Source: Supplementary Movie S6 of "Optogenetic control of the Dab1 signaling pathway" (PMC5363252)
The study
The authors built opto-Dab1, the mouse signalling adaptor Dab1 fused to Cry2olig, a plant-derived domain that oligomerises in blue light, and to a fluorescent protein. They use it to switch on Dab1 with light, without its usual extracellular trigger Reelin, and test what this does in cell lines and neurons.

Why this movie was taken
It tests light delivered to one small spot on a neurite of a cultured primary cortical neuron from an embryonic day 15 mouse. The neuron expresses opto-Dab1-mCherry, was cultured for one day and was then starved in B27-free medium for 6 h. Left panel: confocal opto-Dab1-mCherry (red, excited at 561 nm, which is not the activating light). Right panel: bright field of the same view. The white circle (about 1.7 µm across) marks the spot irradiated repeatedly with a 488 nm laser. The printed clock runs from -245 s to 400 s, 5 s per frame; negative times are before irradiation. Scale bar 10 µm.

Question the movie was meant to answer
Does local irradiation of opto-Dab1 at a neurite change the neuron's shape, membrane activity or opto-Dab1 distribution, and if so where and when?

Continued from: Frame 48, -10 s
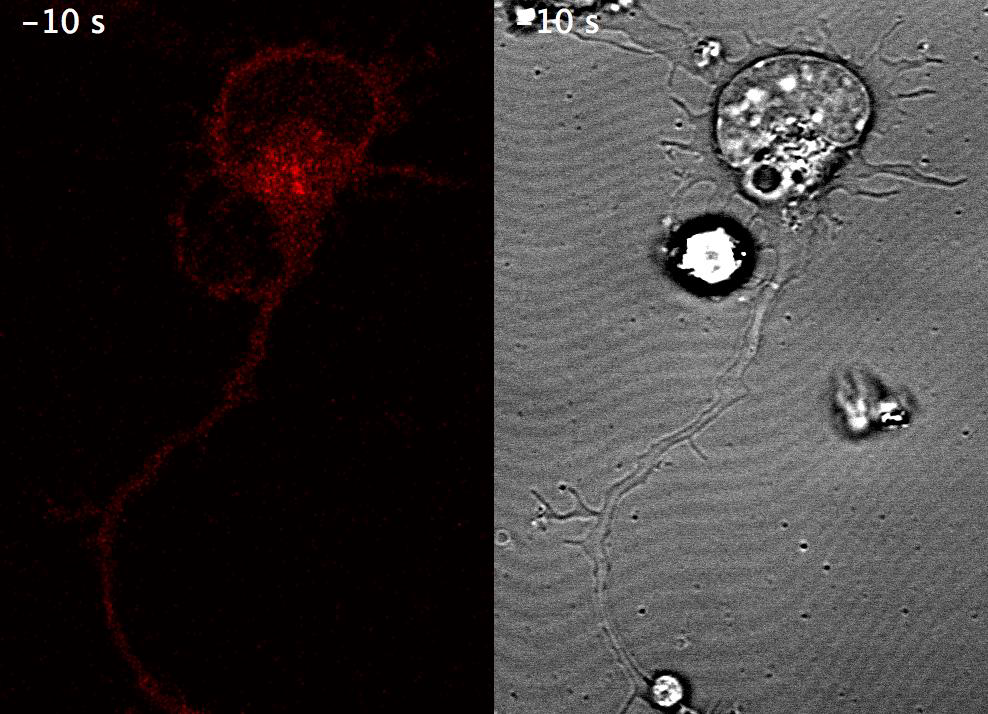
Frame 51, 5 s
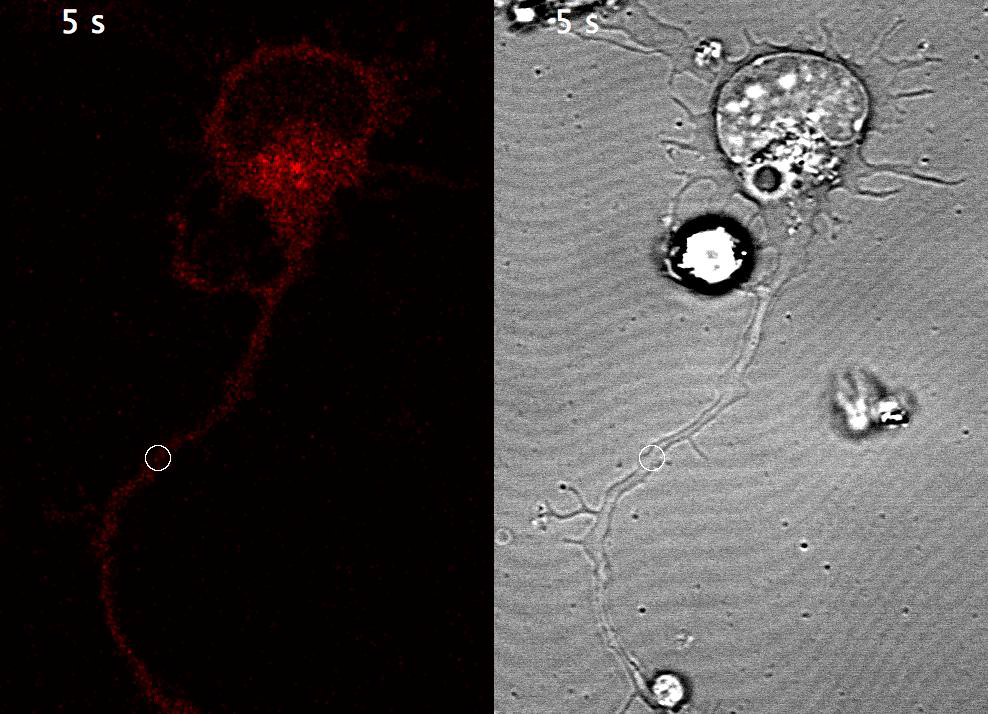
Irradiation has now begun on the main neurite, between the mid-shaft spur and the forked branch, where 488 nm light should start Cry2olig-driven clustering of opto-Dab1. At 5 s the shaft inside the circle keeps its outline, and opto-Dab1-mCherry there stays weak and diffuse. That is unsurprising, since Cry2olig clusters usually need tens of seconds to become visible, and small oligomers could signal unseen.

Just before light, the neuron threw up a new bright fold between the round body and the proximal shaft. It appears at -5 s, persists at 0 s and has nearly collapsed by 5 s, while a streak and brighter opto-Dab1 lie along the body's opposite lower rim, probably another ruffle. This junction therefore enters the light period still cycling through ruffles.

The outermost prong of the forked branch, clear at 0 s, has vanished by 5 s. It may have retracted or lifted from focus; given this branch's earlier restlessness, one frame cannot link this to light.

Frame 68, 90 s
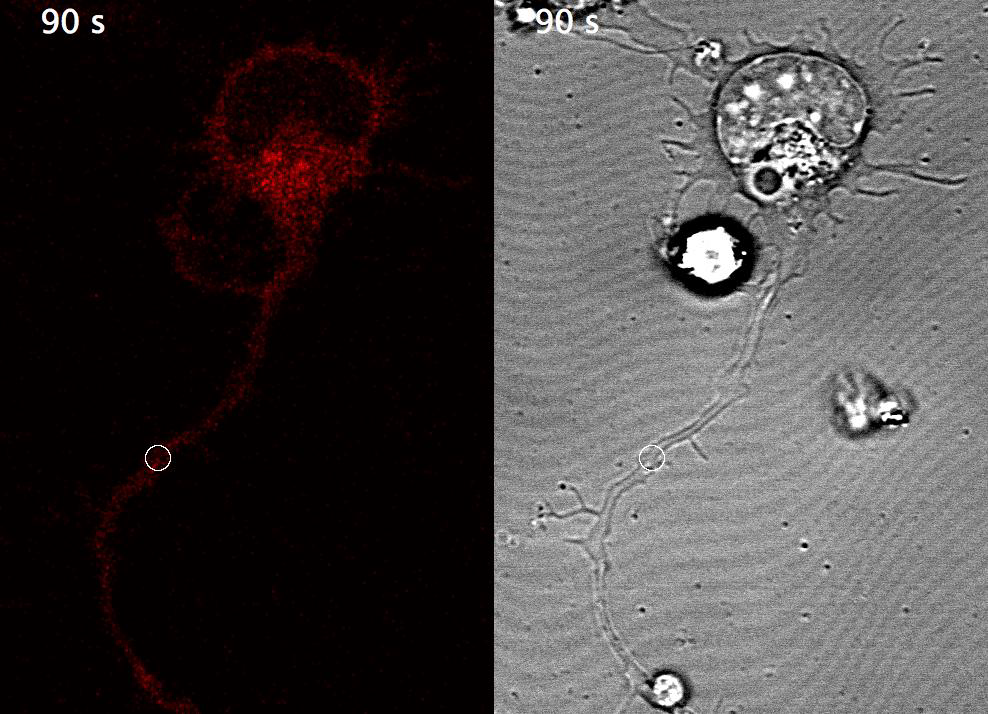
After about 90 s of repeated irradiation, the neurite is gathering opto-Dab1 at the lit spot while its shape there has hardly changed. From about 60 s opto-Dab1-mCherry inside the circle rises to about a third above its dark level. The rise is confined to the shaft within roughly 3 µm of the light; stretches farther toward the soma and beyond the branch stay level. This fits light-driven oligomers holding opto-Dab1 in place while fresh protein diffuses in, though slight thickening of the shaft could add to it. No separate bright cluster can be made out. The shaft looks slightly more textured at 60 and 90 s, but no protrusion crosses its outline, and the nearby spur and forked branch keep their positions.

The strongest membrane activity remains at the proximal junction, far from the light. Folds brighten there by 35 s, reach across the shaft as a short spike at 60 s, then recede, leaving a streak along the shaft by 90 s. On the round body's far side, opto-Dab1 broadens outward by roughly 1 µm, probably cytoplasm entering a spreading lobe. Both resemble the actin-driven remodelling seen before light, so they are not evidence of a Dab1 response.

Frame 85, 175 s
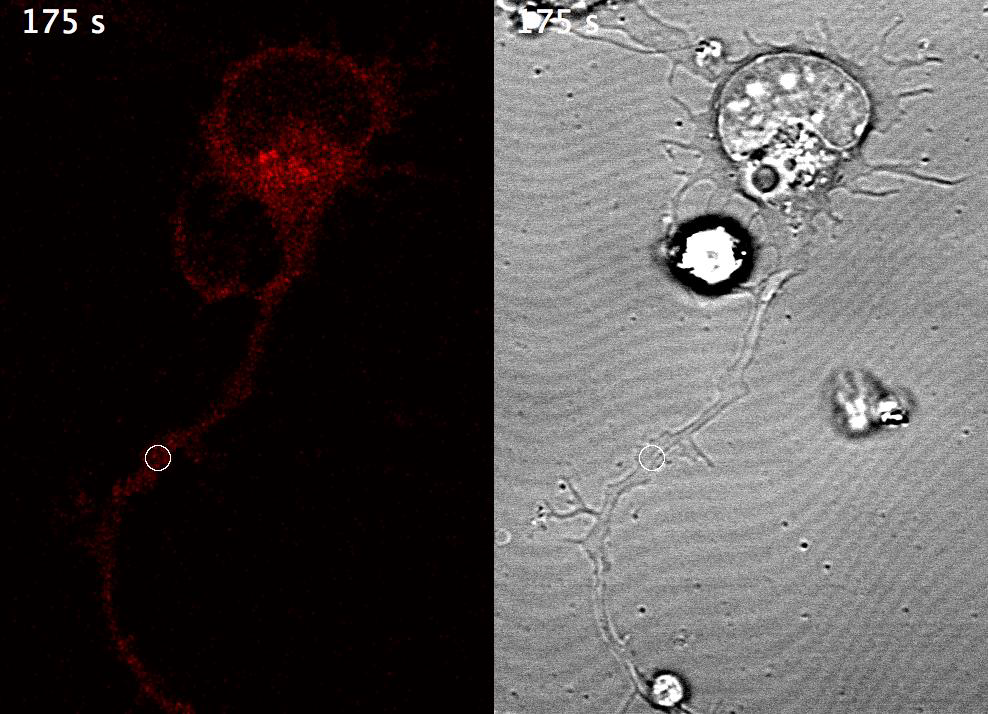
The neurite now begins to remodel its membrane at the lit spot, after opto-Dab1 has already built up there. Opto-Dab1-mCherry inside the circle reaches roughly 1.6-2 times its dark level between 120 and 170 s, still without a distinct cluster, and the raised stretch covers about 3 µm of shaft on each side. A small bump crosses the shaft's edge beside the circle at 120-130 s. By 155-160 s short projections stand on both sides, and by 175 s the shaft between circle and spur has lost its smooth parallel edges, with a faint fringe of opto-Dab1 outside its former outline. The spur also twitches, looks slightly longer, and carries more opto-Dab1. Clustered Dab1 could drive this by recruiting PI3K, Crk or Nck to promote actin assembly, and accumulation before protrusion is the order such a mechanism predicts. Earlier spontaneous ruffling keeps the link to light tentative.

At the proximal junction, a ruffle rises under the round body by 120 s, persists through 160 s and largely collapses by 175 s, leaving a flared fold on the shaft. The far-side lobe noted at 90 s has receded to a thin rim, so this site continues its earlier cycles. The brighter, thicker-looking shaft at 145 s was a brief focus shift, not swelling.

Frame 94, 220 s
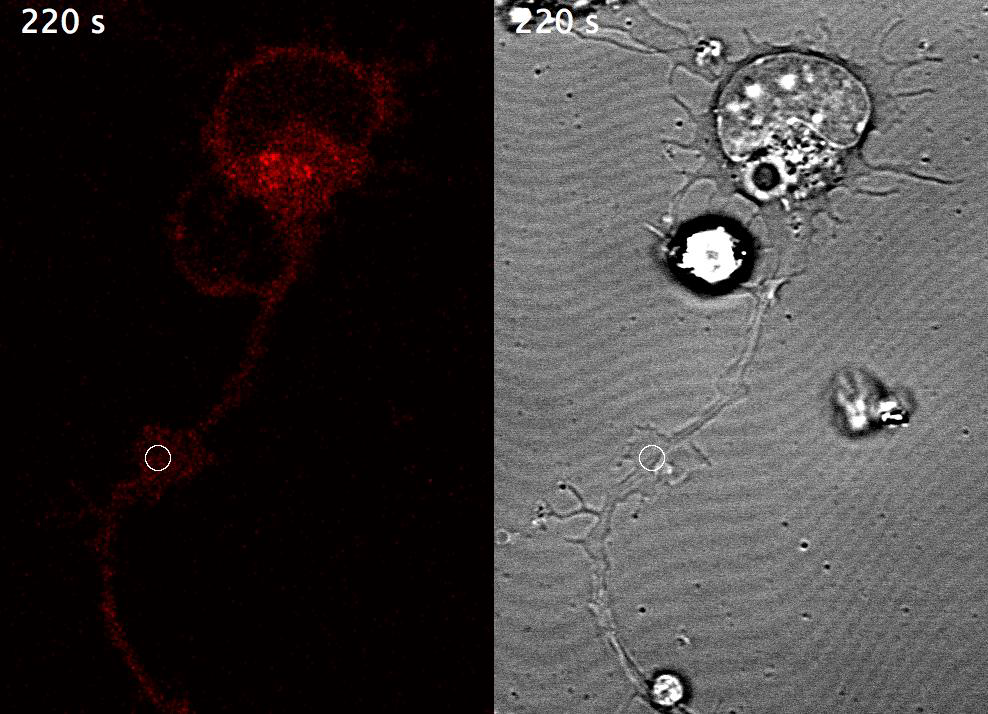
The neurite is now pushing out a thin lamella around the lit spot, the strongest evidence so far for a local light response. From the ragged edges of 175 s, scalloped margins advance on both sides of the shaft. By 220 s they form a sheet roughly 5-6 µm across that reaches the spur. A bright fold, probably a ruffle, rises beside the circle by 200 s, lengthens by 215 s, then breaks into small points by 220 s. Clustered Dab1 recruiting PI3K and Crk/Nck, and through them Rac and Arp2/3, would fit. Spreading becomes strong about three minutes into irradiation, a minute or more after opto-Dab1 began to gather, as if signalling must build up first, although phototoxicity or coincidence is not excluded.

Opto-Dab1-mCherry fills the sheet diffusely without bright clusters, so cytoplasm entering the lamella explains most of its spread. At the spot itself it stays about one and a half times its dark level, so local accumulation continues beneath the sheet. The shaft beyond the forked branch also grows more irregular, perhaps through spreading signal or spontaneous ruffling. Under the round body, the remaining ruffle subsides to a small fold on the shaft, so the new lamella is not part of a cell-wide surge.

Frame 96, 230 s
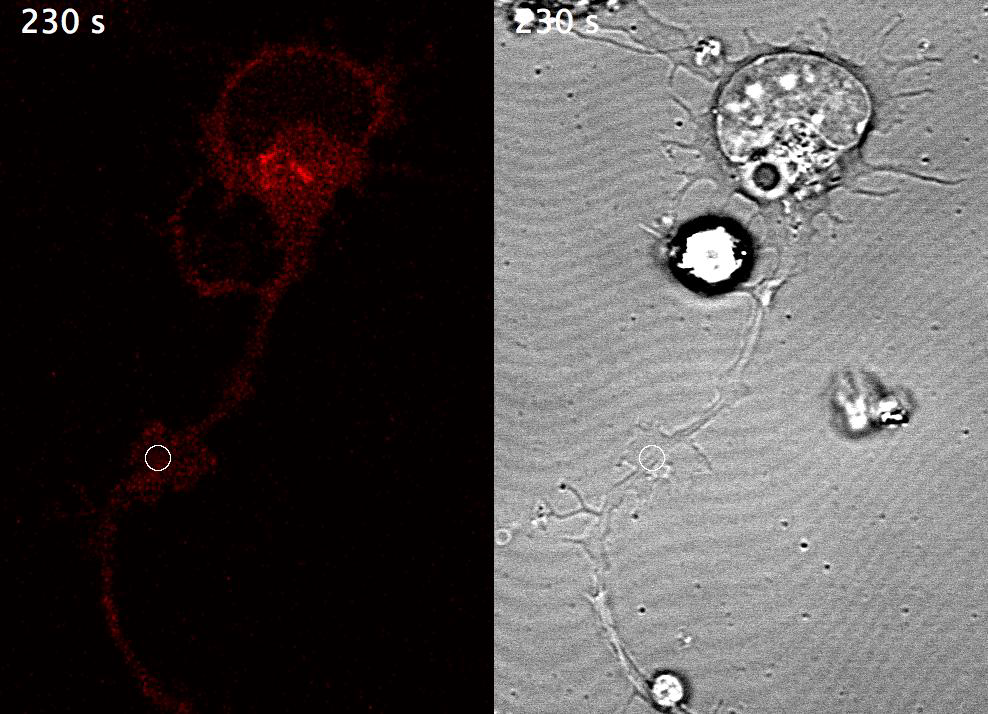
The neurite keeps its lamella spreading around the lit spot and ruffles its surface, rather than collapsing it after one surge. The small points left at 220 s rise again into brighter, looped folds beside the circle by 225 s, then condense to a compact cluster by 230 s. Cycles this fast fit actin assembly at the margin balanced by retrograde flow. The sheet's reach gains only a little in these 10 s, which continues its steady growth since 195 s.

Opto-Dab1-mCherry still fills the sheet out to the spur without bright clusters, favouring cytoplasmic filling there, while the lit stretch of shaft stays about one and a half times as bright as in the dark. The brighter streaks beside the nucleus are within noise.

Beyond the forked branch, the irregular shaft now shows a small flare with short spikes where it narrows, sharpening from 225 s. Spreading signal could contribute, but this stretch also thickened briefly before light.

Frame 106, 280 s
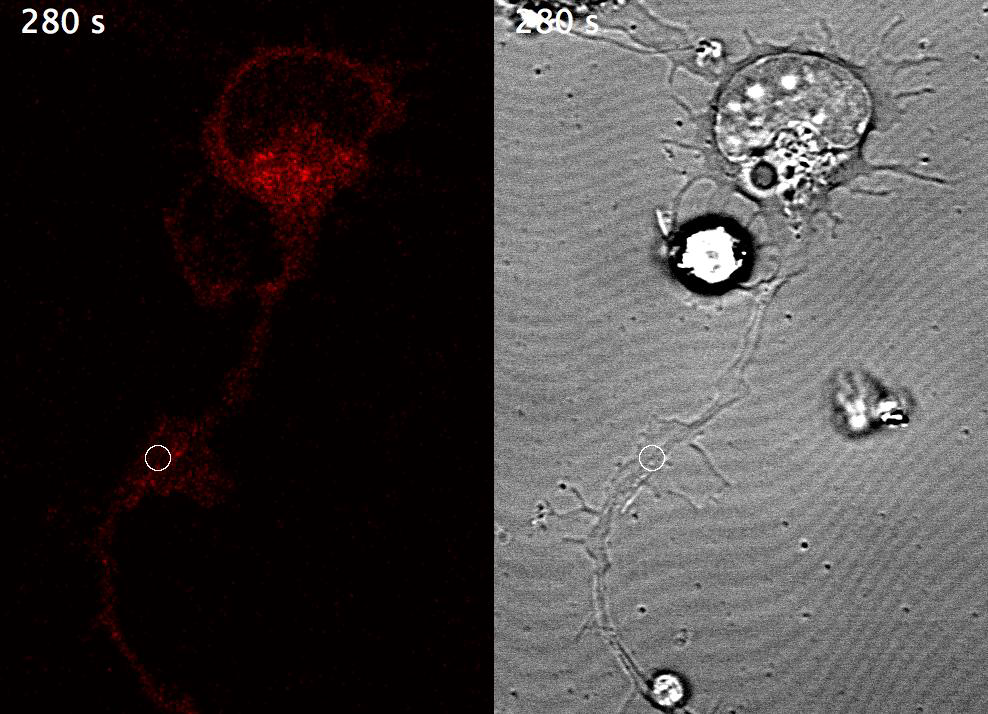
The neurite keeps spreading at the lit spot, mostly on the spur side. By 240 s a scalloped sheet fills the angle between shaft and spur, and through about 270 s it extends roughly 5-6 µm from the shaft while the spur lengthens with it. A bright fold also lies along the shaft between circle and forked branch from about 245 s. By 280 s parts of the margin look drawn in between short spikes, perhaps as retrograde flow overtakes actin assembly around bundled filaments. The persistence around the circle strengthens the case for local Dab1 signalling to Rac and Arp2/3, without proving it.

Opto-Dab1-mCherry extends diffusely with the sheet, still without convincing clusters, and the total within about 5 µm of the light is now over four times its dark value. Just beyond the forked branch the shaft has lost about a fifth of its dark signal while the soma has not changed, so opto-Dab1 is probably being drawn in and held near the spot, not simply bleached.

Beyond the forked branch, the flare becomes a side filopodium about 2 µm long by 265 s, which swings to a slanting position slightly farther along by 280 s. Ruffles also return under and on the far side of the round body, so remodelling is strongest near the light but not exclusive to it.

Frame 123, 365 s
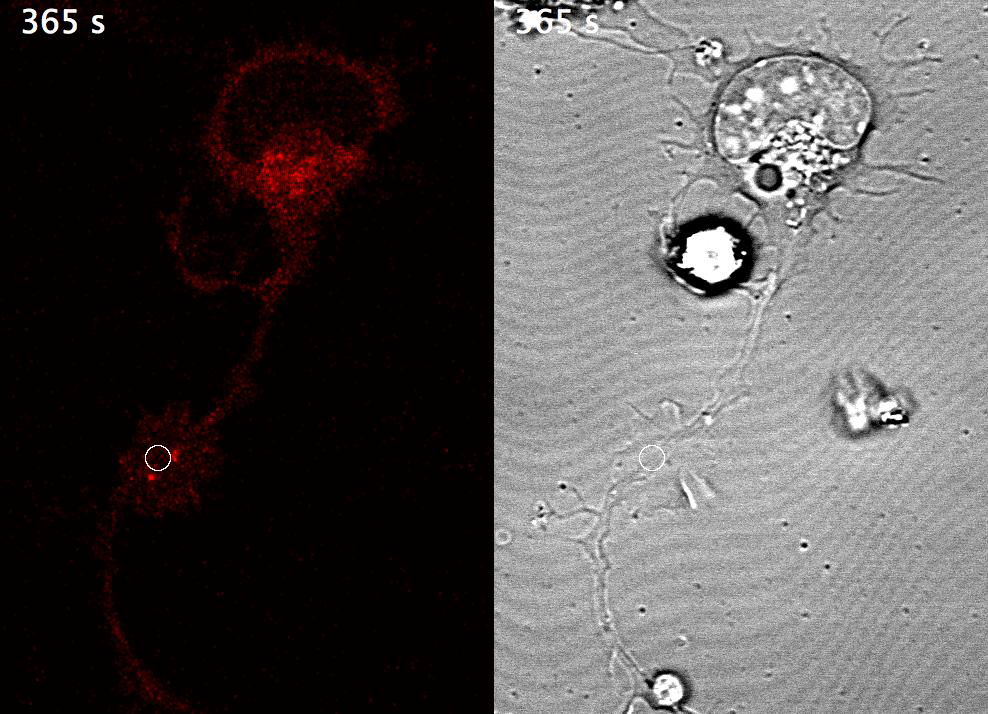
The neurite has turned the lit stretch into a broad, flat lamella, and the spread is now centred on the light. Opto-Dab1-mCherry, which leaned toward the spur at 280 s, forms a spiky-edged patch about 10 µm across on both sides of the circle. The shaft's edges still run through the sheet almost to the circle, so its microtubule core probably persists. Ruffling peaks on the soma side near 325 s, then condenses to a bright point on the shaft. From 335 s the sheet engulfs the spur, whose place is taken by upright, fan-like folds, consistent with strong Rac- and Arp2/3-type actin assembly.

Opto-Dab1 also shows its first convincing puncta. A spot on the soma side of the circle brightens gradually from about 315 s, a second appears on the opposite side at 340 s, and both remain at 365 s in nearly the same places on the shaft, under 2 µm from the centre of the light. They are probably Cry2olig clusters, although endosomes or folded membrane could look similar. The shaft beyond the forked branch keeps losing signal, now about 30% below its dark level.

The slanting filopodium there folds in against the shaft and fades by about 335 s, so activity did not follow the lamella's growth. The ruffle under the round body rises and subsides again, as before light.

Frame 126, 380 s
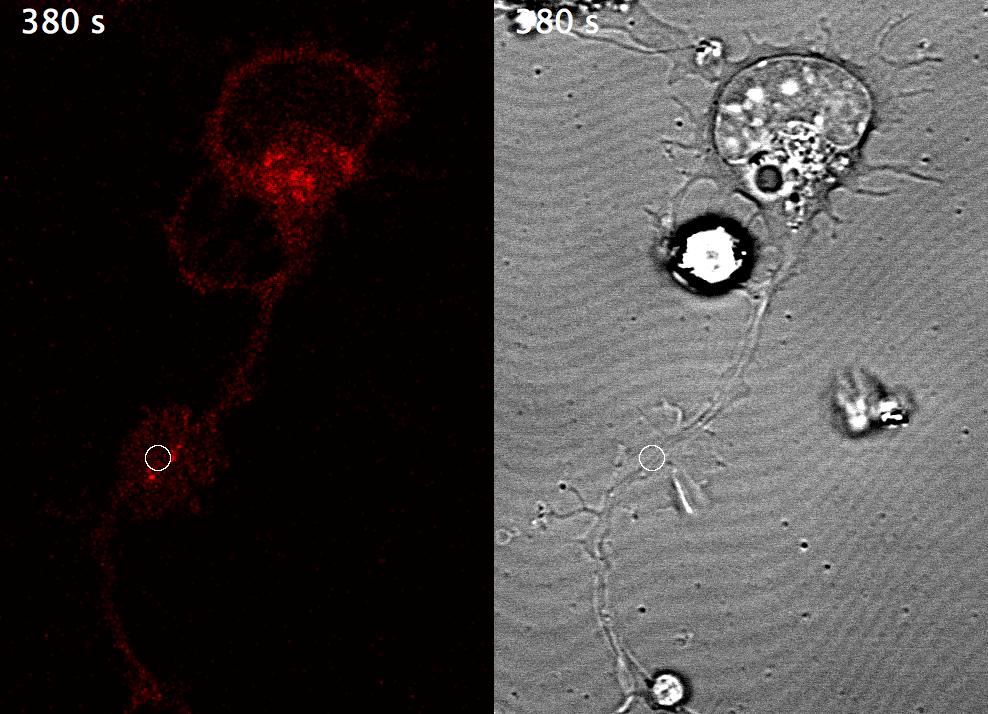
The neurite now maintains its lamella around the lit spot and reorganises it rather than enlarging it much. Opto-Dab1-mCherry still fills a patch of about the same size, while the sheet's outer margin sharpens into short spikes. The upright folds narrow to one dominant ridge, and the bright point on the soma side loosens into streaks along the shaft. This fits actin assembly balanced by retrograde flow, with ruffles folding back and some filaments bundling. The shaft's edges remain visible almost up to the circle, so the lamella appears to spread from the neurite without dismantling it.

The two opto-Dab1 puncta beside the circle stay in place through 380 s, at least twice as bright as the brightest noise before light, with only frame-to-frame variation. Persistence close to the light favours Cry2olig clusters over noise, but does not exclude endosomes. Folds at the distant proximal junction subside by 375 s, again without following the lamella.

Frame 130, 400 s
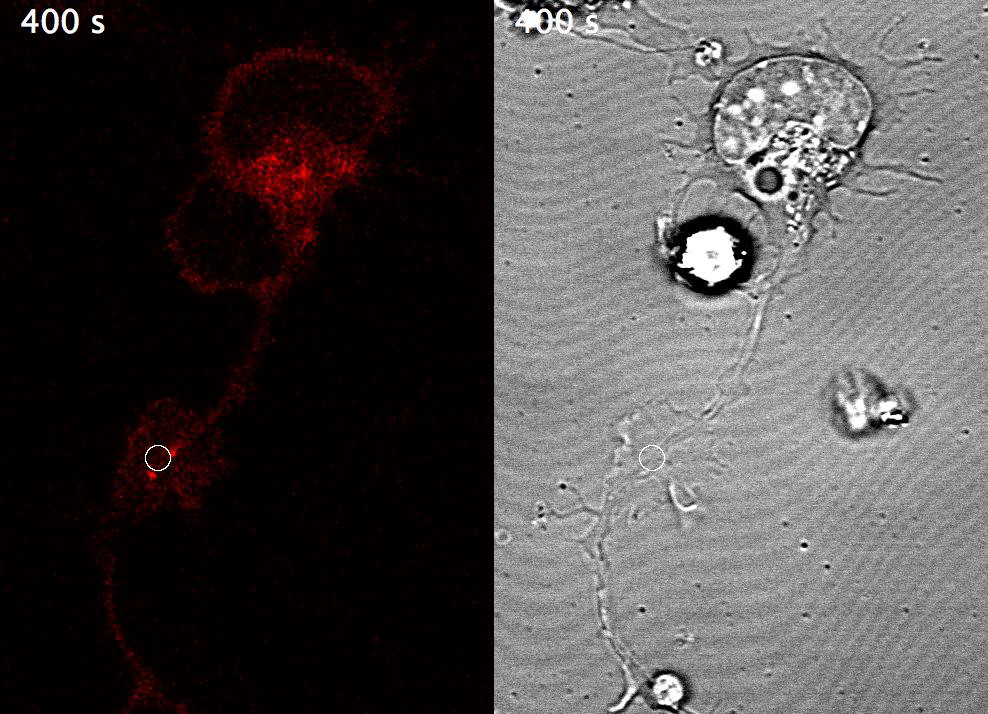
The neurite ends the recording still rebuilding its lamella around the lit spot, now advancing mainly on the side away from the spur. The separate spikes and looped fold there give way by 390 s to a lower, continuous margin, which by 400 s forms a rounded lobe with a bright ruffle at its outer corner. Opto-Dab1-mCherry follows this smoother outline without the patch growing much. Branched actin filling in between bundled spikes would fit. On the spur side, the dominant ridge opens into a forked fold, probably a ruffle collapsing.

Both opto-Dab1 puncta persist beside the circle, strengthening the case for Cry2olig clusters, though endosomes remain possible. A fold also rises on the round body's far side by 400 s, and granules from the soma reach farther into the base of the neurite, so ruffling and organelle traffic continue elsewhere.

Overall, opto-Dab1 gathered at the lit spot from about one minute, the shaft edge first bulged at about two, and sustained local spreading unmatched in the dark baseline followed from about three. This order supports local Dab1 signalling to actin, but without an irradiated control in the same kind of neurite it cannot exclude phototoxicity.

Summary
Dab1 normally acts when Reelin clusters its receptors. Src-family kinases then phosphorylate Dab1, which recruits PI3K, Crk/CrkL and Nck and so reaches the actin cytoskeleton. Opto-Dab1 replaces Reelin with blue-light clustering through Cry2olig.

Before light (-245 to 0 s), opto-Dab1-mCherry was diffuse along the neurite. The neuron was already active: a sheet beside the round body advanced until about -80 s and had withdrawn by -35 s, the far-side process extended and retracted, and the side branch remodelled.

After light began, opto-Dab1 rose first. At the lit shaft it was about a third above its dark level at 60-90 s and 1.6-2 times that level at 120-170 s. The shaft edge first bulged at 120-130 s, was ragged by 175 s and carried a lamella 5-6 µm across by 220 s. By 340-400 s the opto-Dab1 patch was about 10 µm across, and the shaft still ran into it. Two puncta flanked the circle from 340 s. Rac- and Arp2/3-driven actin assembly is the probable cause, but neither was imaged.

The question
Largely answered for this cell. Shape and membrane activity changed at and around the lit spot: the shaft is smooth at -245, -60 and -10 s, bears a lamella at 220 s and a broad ruffling sheet at 400 s. Neither the size nor the persistence of this sheet has a match on this stretch before light.

Opto-Dab1 distribution changed too. The early rise was confined to about 3 µm of shaft on each side and came before any clear protrusion, so it is probably true accumulation. Later spread mostly reports cytoplasm filling new membrane, since the sheet is only slightly brighter per area than the spontaneous one beside the round body. Just beyond the forked branch the shaft lost about a third of its signal while the soma did not, so protein was probably drawn in and held.

The cause is less certain here: one cell, ruffling elsewhere, and no irradiation control in a neurite. Companion movies help. In COS7 cells, lit opto-Dab1 gathers and the edge advances, whereas the 5F version, which lacks the tyrosines that are phosphorylated (PMC4928174), gathers about fourfold with no advance or ruffling. That argues against light or clustering alone, at least in COS7.

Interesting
First, accumulation (60-90 s) came before protrusion, and distinct puncta came last (340 s). Small oligomers may signal before visible clusters form; the puncta could be larger clusters or endocytosed complexes. A companion neuron has bright puncta in its unlit soma before light, so endosomes need a marker. The order is fairly clear. Imaging PI3K or Rac biosensors alongside opto-Dab1 would test it.

Second, the sheet grew several times wider than the lit spot, while the shaft beyond the forked branch showed only transient filopodia. Oligomers may be held by slow diffusion, or actin may simply push the sheet outward. Rapid switching-off seems less likely: a CRY2olig tool takes 15-20 min to recover in the dark (PMC9763335), and in a companion neuron the lit-spot signal took several minutes to fade. In hippocampal neurons, branches starting from lamellipodia often collapse within hours (PMC8714070), so this need not become a branch. Varying spot size, PI3K, Src or Arp2/3 inhibitors, and following microtubule entry would help.

Third, membrane beside the round body ruffled repeatedly before and during light. Contact may stimulate actin locally, as in engulfment. The repetition is clear, the cause a guess. Placing inert beads against neurites would test it.

